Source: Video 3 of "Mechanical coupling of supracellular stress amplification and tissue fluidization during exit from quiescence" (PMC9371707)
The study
The authors grow confluent monolayers of human HaCaT keratinocytes, make them quiescent by removing serum, then add serum back to trigger exit from quiescence. They use live imaging, traction force microscopy, inhibitors and a mathematical model to ask how mechanical forces and cell movement are related during this transition.

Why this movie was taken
It looks at actin at the underside of the cells soon after serum return. The cells stably express LifeAct-RFP (red), which labels actin filaments. They were seeded at confluent density in a glass-bottom dish, kept without serum for 48 h and then restimulated with serum. Single panel: one confocal z-plane at the basal cell surface, 40x oil objective, 37 °C and 5% CO2. The legend says the movie covers the first two hours after serum stimulation, with 2 min between frames (55 frames; no clock is printed). Scale bar 50 µm.

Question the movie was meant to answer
Does the organisation of actin at the basal cell surface change during the first two hours after serum is added back, and if so how, where and when?

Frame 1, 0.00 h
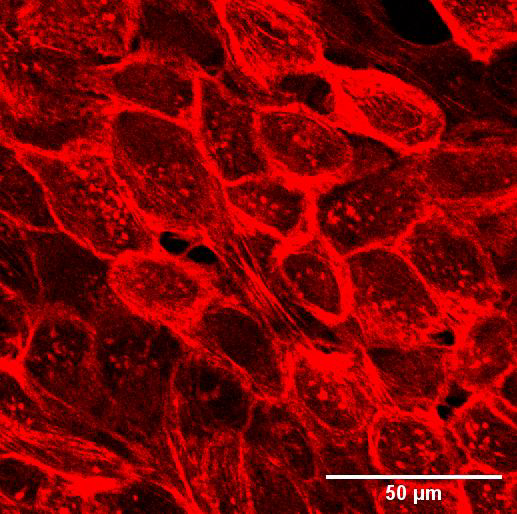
These HaCaT keratinocytes form a confluent epithelial sheet in which actin does two mechanical jobs: belts along the cell borders couple neighbours through cadherin junctions, while filaments at the basal surface, bundled with myosin and anchored at integrin adhesions, let each cell grip and pull on the substrate. Two days without serum have left the cells quiescent. Serum carries growth factors and lipids such as LPA, which in other cells activate Rho- and Rac-family GTPases and so drive contractile bundles or protrusive lamellipodia. The experiment asks whether, where and how fast the basal network is rebuilt once serum returns.

At the start, the cells hold most of their filamentous actin at their edges, as thick bands that thicken further where several cells meet. Beneath many cell bodies LifeAct reports only a dim meshwork with scattered puncta, possibly endocytic or adhesion-related actin clusters. Stress fibres are not absent: a few cells carry long parallel bundles, notably a cable running between cells near the centre and others at the lower left. Small cell-free gaps persist at some junctions, and no broad lamellipodium is obvious. Cells differ in overall brightness, probably through reporter expression, so each is best compared with itself over time.

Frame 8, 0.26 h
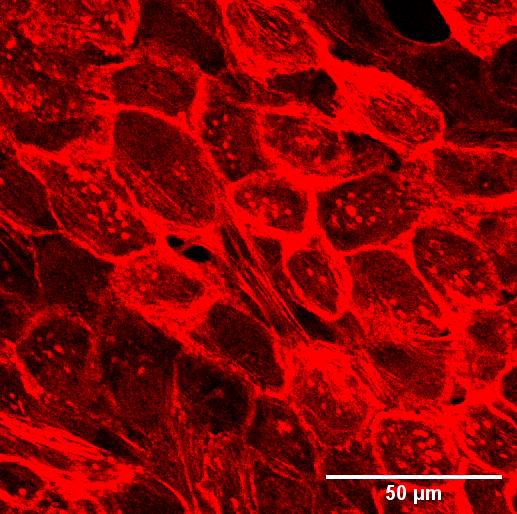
Within the first quarter hour the cells begin to remodel basal actin locally rather than across the whole sheet. Below the central cable, one cell enlarges its compact actin patch across its upper right side, while the tight bundle it already carried along that flank opens into a fan of fine, roughly parallel filaments reaching toward its neighbour by about 0.11-0.19 h. The neighbour beside it also gains faint aligned fibres. This is probably Rho-driven bundling of filaments against basal adhesions, although LifeAct does not report tension or adhesion.

The oval cell above the centre loosens its crisp rounded right-hand rim, and faint filaments fill the thin wedge of basal cytoplasm beside it. That wedge was there from the start and its tip does not advance, so this is redistribution of actin rather than a clear protrusion.

The cells around the small gaps do move their edges. The paired central gaps lose about half of their area and those at lower right are reduced to slits, so bordering cells spread or are pulled together. The large upper gap loses only about a tenth. Many other cells keep their puncta and thick borders.

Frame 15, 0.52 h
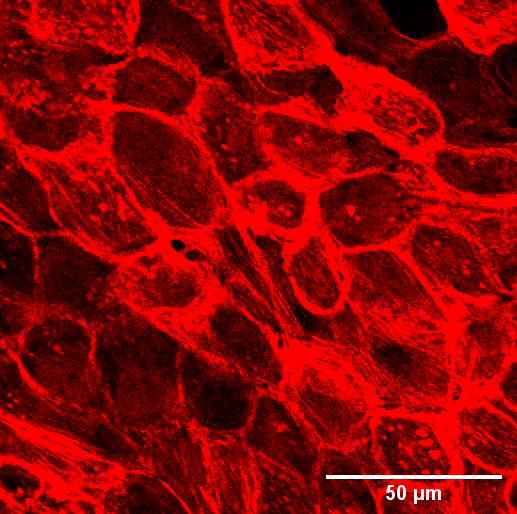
The cells now shift basal actin from scattered clusters toward aligned fibres, and the change reaches well beyond the few early responders. The elongated cell left of centre loses many puncta while long, fine filaments appear along its axis. The cell at the bottom, left of centre, resolves a coarse, tangled network into a parallel fan. Right of centre, a cell with a diffuse actin patch gains oblique filaments beside it. Serum-activated RhoA probably drives this through formin-based assembly and myosin bundling, though whether the puncta supply actin for the fibres cannot be told here.

Puncta fade gradually and unevenly: the cell above the scale bar keeps large clusters, so a focus shift alone is an unlikely explanation for the whole sheet. Two dim cells at the lower left are an exception. A nuclear disc comes into view there as their puncta vanish, so the optical plane now cuts them higher, or their nuclei have sunk.

The paired central gaps shrink by about four fifths in this interval and the lower-right slit nearly closes, as neighbours spread or are drawn together. The large upper gap has lost about a fifth of its visible area since the start. Thick border actin persists and cells scarcely change position, so internal reorganisation is so far outpacing migration.

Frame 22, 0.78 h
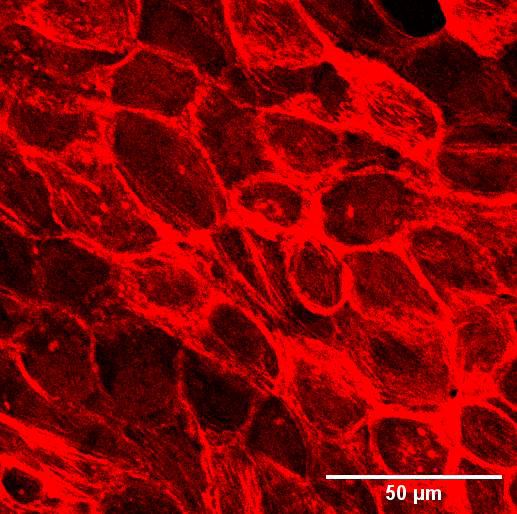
The cells keep trading scattered basal clusters for filaments aligned with their edges and long axes, with little net movement. The cell right of the large oval one loses most of its remaining puncta, and clusters thin out in cells at the upper left. Even the cell above the scale bar, which had resisted, now holds fewer, smaller clusters. Across the sheet, bright clusters have fallen to roughly half their starting number, and the decline levels off after about 0.65 h. The small oval cell right of the central cable develops fine filaments just inside its thick rim, and the cable itself separates into distinct, well-spaced strands. Continued RhoA/myosin bundling probably explains this, although LifeAct cannot distinguish new assembly from rearranged filaments.

The paired central gaps, already reduced to remnants, disappear by about 0.74 h as bordering cells finish spreading or being drawn together. Sealing is not uniform: the lower-right slit, almost shut at about 0.5-0.6 h, reopens by 0.67 h as a small round hole and persists, perhaps because neighbours pull on that multicellular vertex. The large upper gap barely changes in this interval, so no sheet-wide spreading is evident yet.

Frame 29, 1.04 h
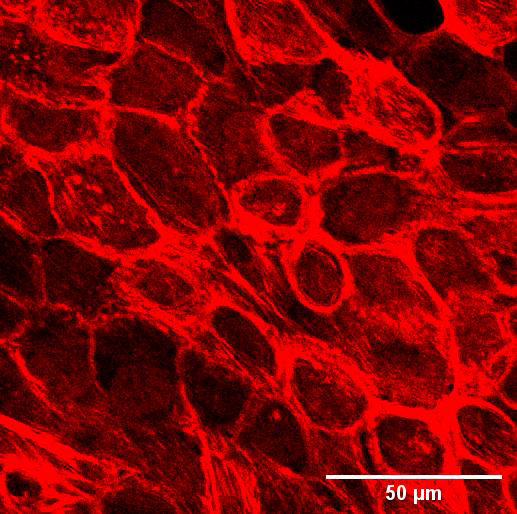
The cells now gather basal actin into peripheral belts as well as straight fibres. The clearest case lies just below centre: a cell with a broad, diffuse actin patch along its upper right side, which had already begun to thin, clears it fastest from about 0.8 to 1.0 h, and by 1.04 h a thick marginal band frames a dimmer interior. In the small oval cell, fine filaments give way to curved bundles lying inside its rim. Myosin-driven compaction of a cortical meshwork would explain both, although a slight height change could add to the effect. The fan at the bottom also coarsens into thicker parallel bundles.

The loss of clusters is not one-way: the elongated cell left of centre regains coarse, streak-like clusters, and puncta stand out again in an upper-left cell. These structures probably turn over rather than simply convert into fibres.

The lower-right hole shrinks to a speck after 0.89 h, while the large upper gap persists. Cells still mostly hold their positions.

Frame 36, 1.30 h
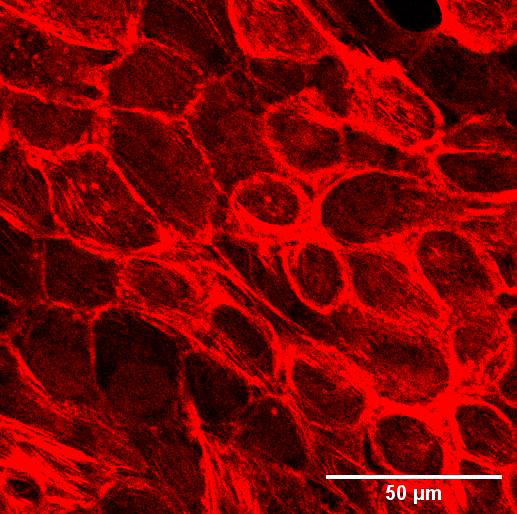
The cells now consolidate some fine basal filaments into fewer, longer cables that line up across several neighbours, while taking others down. The clearest case is below and left of the small oval cell: a loose mesh with thin strands at 1.04 h draws together by about 1.19 h into continuous arcs, which run from the multicellular vertex along the upper edge of the cell below and on down the diagonal. Myosin II probably zips the filaments together, and end-to-end alignment at the vertex suggests, without proving, that tension passes between cells.

Beside these arcs, the right-hand strands of the original central cable fray and fade, losing about a third of their signal relative to the sheet, so the cell that carried them begins to clear its middle. Stress fibres present before are thus dismantled in the same cell neighbourhood where new arcs form.

The elongated cell left of centre converts part of its streaky clusters into fine parallel fibres on its left side, and a cell at the left edge gains similar filaments. Right of centre, two cells sharpen diffuse actin into marginal bands. The bottom fan frays along its right side but keeps a strong strand on its left.

The lower-right speck seals, the large upper gap narrows by roughly a tenth, and cells barely change places.

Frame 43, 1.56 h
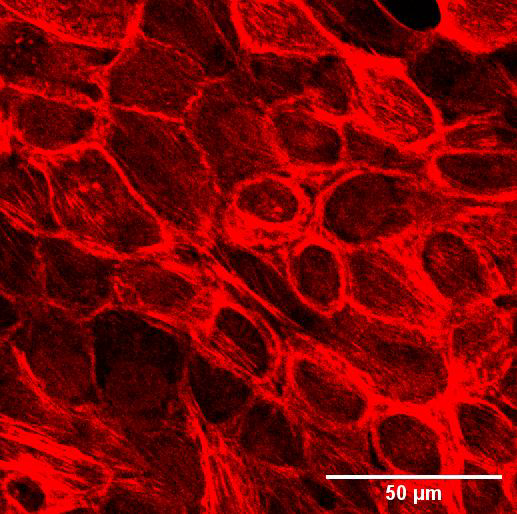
The cells now resolve thick shared actin bands into separate marginal belts, while some assemble straighter basal cables. Just below centre, one cell strengthens loose strands along its lower left flank into distinct parallel cables by about 1.41 h, and its far rim becomes a curved belt. The band it shared with its lower right neighbour splits in two, leaving a narrow dim seam from about 1.48 h. Around the two small oval cells, merged actin likewise separates into concentric arcs. The cell that began with the central cable has almost cleared its interior, with cables left only along its flank.

Myosin II is probably compacting each cell's cortex into bundles that pull on its own adhesions. The seams need not mean broken junctions: cadherin contacts lie higher, outside this basal plane, and a slight focus change could sharpen rims, though it would not readily explain cables strengthening in one cell.

The elongated cell left of centre dims its clusters but keeps fine fibres. The large upper gap narrows until about 1.4 h, to a little over half of its starting visible area, and then holds. Cells keep their positions, so reorganisation still outpaces migration.

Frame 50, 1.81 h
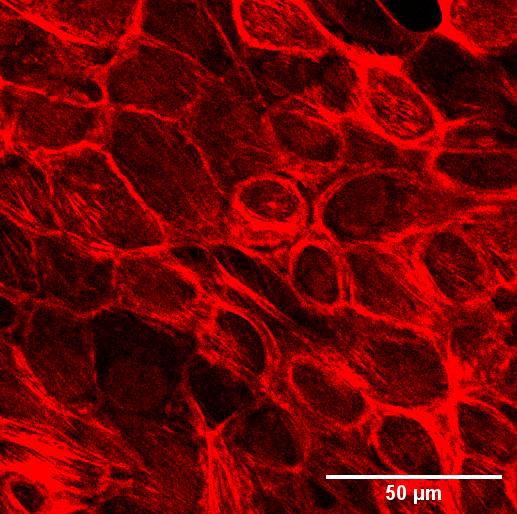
The cells keep turning over basal actin, building straight bundles in some places while taking them apart in others. The elongated cell left of centre replaces its remaining clusters with longer, parallel streaks, most clearly from about 1.74 h, and its left-hand neighbour strengthens similar fibres. At upper right, a cell coarsens its fine interior filaments into short bundles inside a sharper rim. Myosin II probably bundles these filaments between basal adhesions.

Just below centre, by contrast, the cell that had built distinct flank cables keeps them until about 1.70 h and then blurs them into short, granular pieces by 1.81 h, while the arcs along its far rim stay and separate further. Its lower-right neighbour also loosens part of its marginal band, so those belts and cables were not settled structures.

Below them, the bottom fan draws together at a sharpened multicellular vertex. The edge that its cell shared with the dim cell above, flat and about 11 µm long in the first hour, has now narrowed almost to a point, so the fan's bundles probably pull there and shorten that border.

Seams widen beside the small oval cell; a slight focus drop could exaggerate this. The large upper gap no longer narrows and cells hold their positions.

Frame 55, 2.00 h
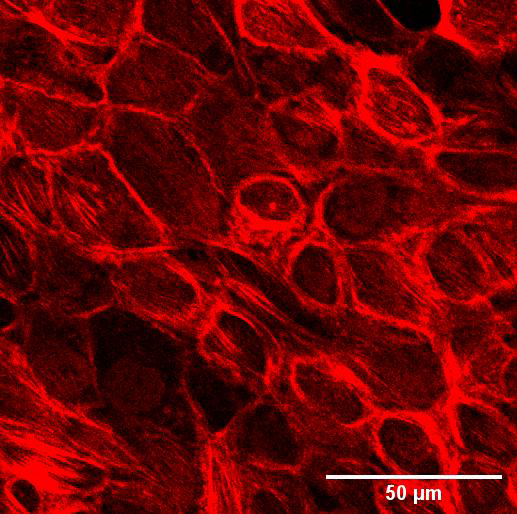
The cells end the two hours still rebuilding basal actin rather than settling into a fixed pattern. Just below centre, the cell whose flank cables had broken up into granular pieces forms a few distinct, short parallel bundles again, from about 1.93 h, though only at the upper end of that flank. Fast cycles of actin assembly and myosin bundling probably explain this. Beside it, the thick diagonal cable separates into thinner strands, and the cell to its lower right loses the lower-left part of its rim, leaving a hooked arc.

Above and right of centre, an oval cell gains fine, aligned filaments along its upper side, and cells at the left edge sharpen their long parallel fibres. Some lower-left borders fade where nuclear outlines lie in the optical plane, so focus may contribute there.

The large upper gap ends at a little over half of its starting visible area and cells keep their neighbours; patches of the sheet have shifted by only about 3 µm in two hours, 7 µm at most. Over two hours, then, basal actin shifts unevenly from clusters and meshwork toward aligned bundles and marginal arcs, before any obvious migration. Without an unstimulated control, this movie alone cannot assign that to serum.

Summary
Keratinocytes in a sheet hold neighbours through junctional actin and grip the substrate through basal filaments, which myosin can bundle between adhesions. At 0.00 h these quiescent cells had thick edge bands, dim basal meshwork with puncta, and only a few stress fibres. By 0.26 h single cells had opened bundles into fans of filaments, and cells were closing small gaps. By 0.52 h many cells were losing puncta while fine aligned fibres appeared in several; bright puncta fell to about half by 0.65 h and then levelled off. Most small gaps had closed by about 0.75 h and the last by 1.3 h.

From about 0.8 h, cells gathered diffuse actin into marginal belts. By 1.30 h some had drawn meshwork into longer cables, and by 1.56 h shared bands were separating into concentric arcs, while most of the original central cable had been dismantled. One flank's cables broke up by 1.81 h and partly reformed from about 1.93 h, so the network kept turning over. Cells kept their neighbours and shifted only a few micrometres, although one shared border shrank almost to a point. In the same cell system, sheet migration peaks 8-16 h after serum and requires EGF receptor signalling (PMC6131553). Rho- and Rac-driven assembly with myosin bundling is a probable mechanism here, but none of these proteins was imaged.

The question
Partly answered. Basal actin does reorganise: puncta and diffuse meshwork largely give way to aligned bundles and marginal arcs. The change starts in single cells within 15 minutes, is widespread by 0.52 h and continues unevenly to 2.00 h. Frames at 0.00, 0.52 and 1.04 h show the loss of puncta and the sharpening of belts; 1.56 and 2.00 h show arcs, cables and parallel streaks in the elongated cell left of centre. Several cells move against the trend or reverse. The movie has no unstimulated control and no pre-serum frames, so it cannot assign the change to serum. The study's traction movie does show low traction before serum and a sharp rise in the first frame after it (within 16 min), which fits early contractile remodelling but did not image actin. Nuclear outlines from about 0.4-0.5 h in two dim lower-left cells suggest a local focus or height change, and overall brightness falls by about a fifth after 0.5 h, probably bleaching, so late dimming alone is weak evidence of disassembly. At exactly 2 min per frame the film would span 1.8 h.

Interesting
1. Puncta fade across many cells, mostly between 0.2 and 0.65 h, but return temporarily in a few. They could be endocytic actin, podosome-like contacts or adhesion-linked clusters. The companion movie at 15-16 h after serum again shows puncta in some cells, so they are not unique to quiescence. I am fairly sure of the decline, though drift may exaggerate it, and unsure of their identity. Image LifeAct with clathrin, cortactin or vinculin in z-stacks, with and without serum.

2. One cell just below centre builds cables (1.41-1.70 h), fragments them (1.81 h) and rebuilds only short ones (from 1.93 h). This could reflect pulses of RhoA activity or adhesion slippage. I am only moderately sure, since it is a single cell, one cycle and a modest change that focus could mimic. Combine a RhoA sensor, tagged myosin and traction microscopy.

3. Small gaps close while the large upper gap narrows to a little over half of its visible area by 1.4 h and then stalls; one lower-right slit nearly closes, reopens, then seals. The large gap lost at least as much area as the paired central gaps, so it may differ in starting size rather than in edge advance; its far side lies outside the field, so drift may contribute. I am sure of the outcome but not the cause. Make gaps of defined size, ablate their rims, and inhibit ROCK or Arp2/3.

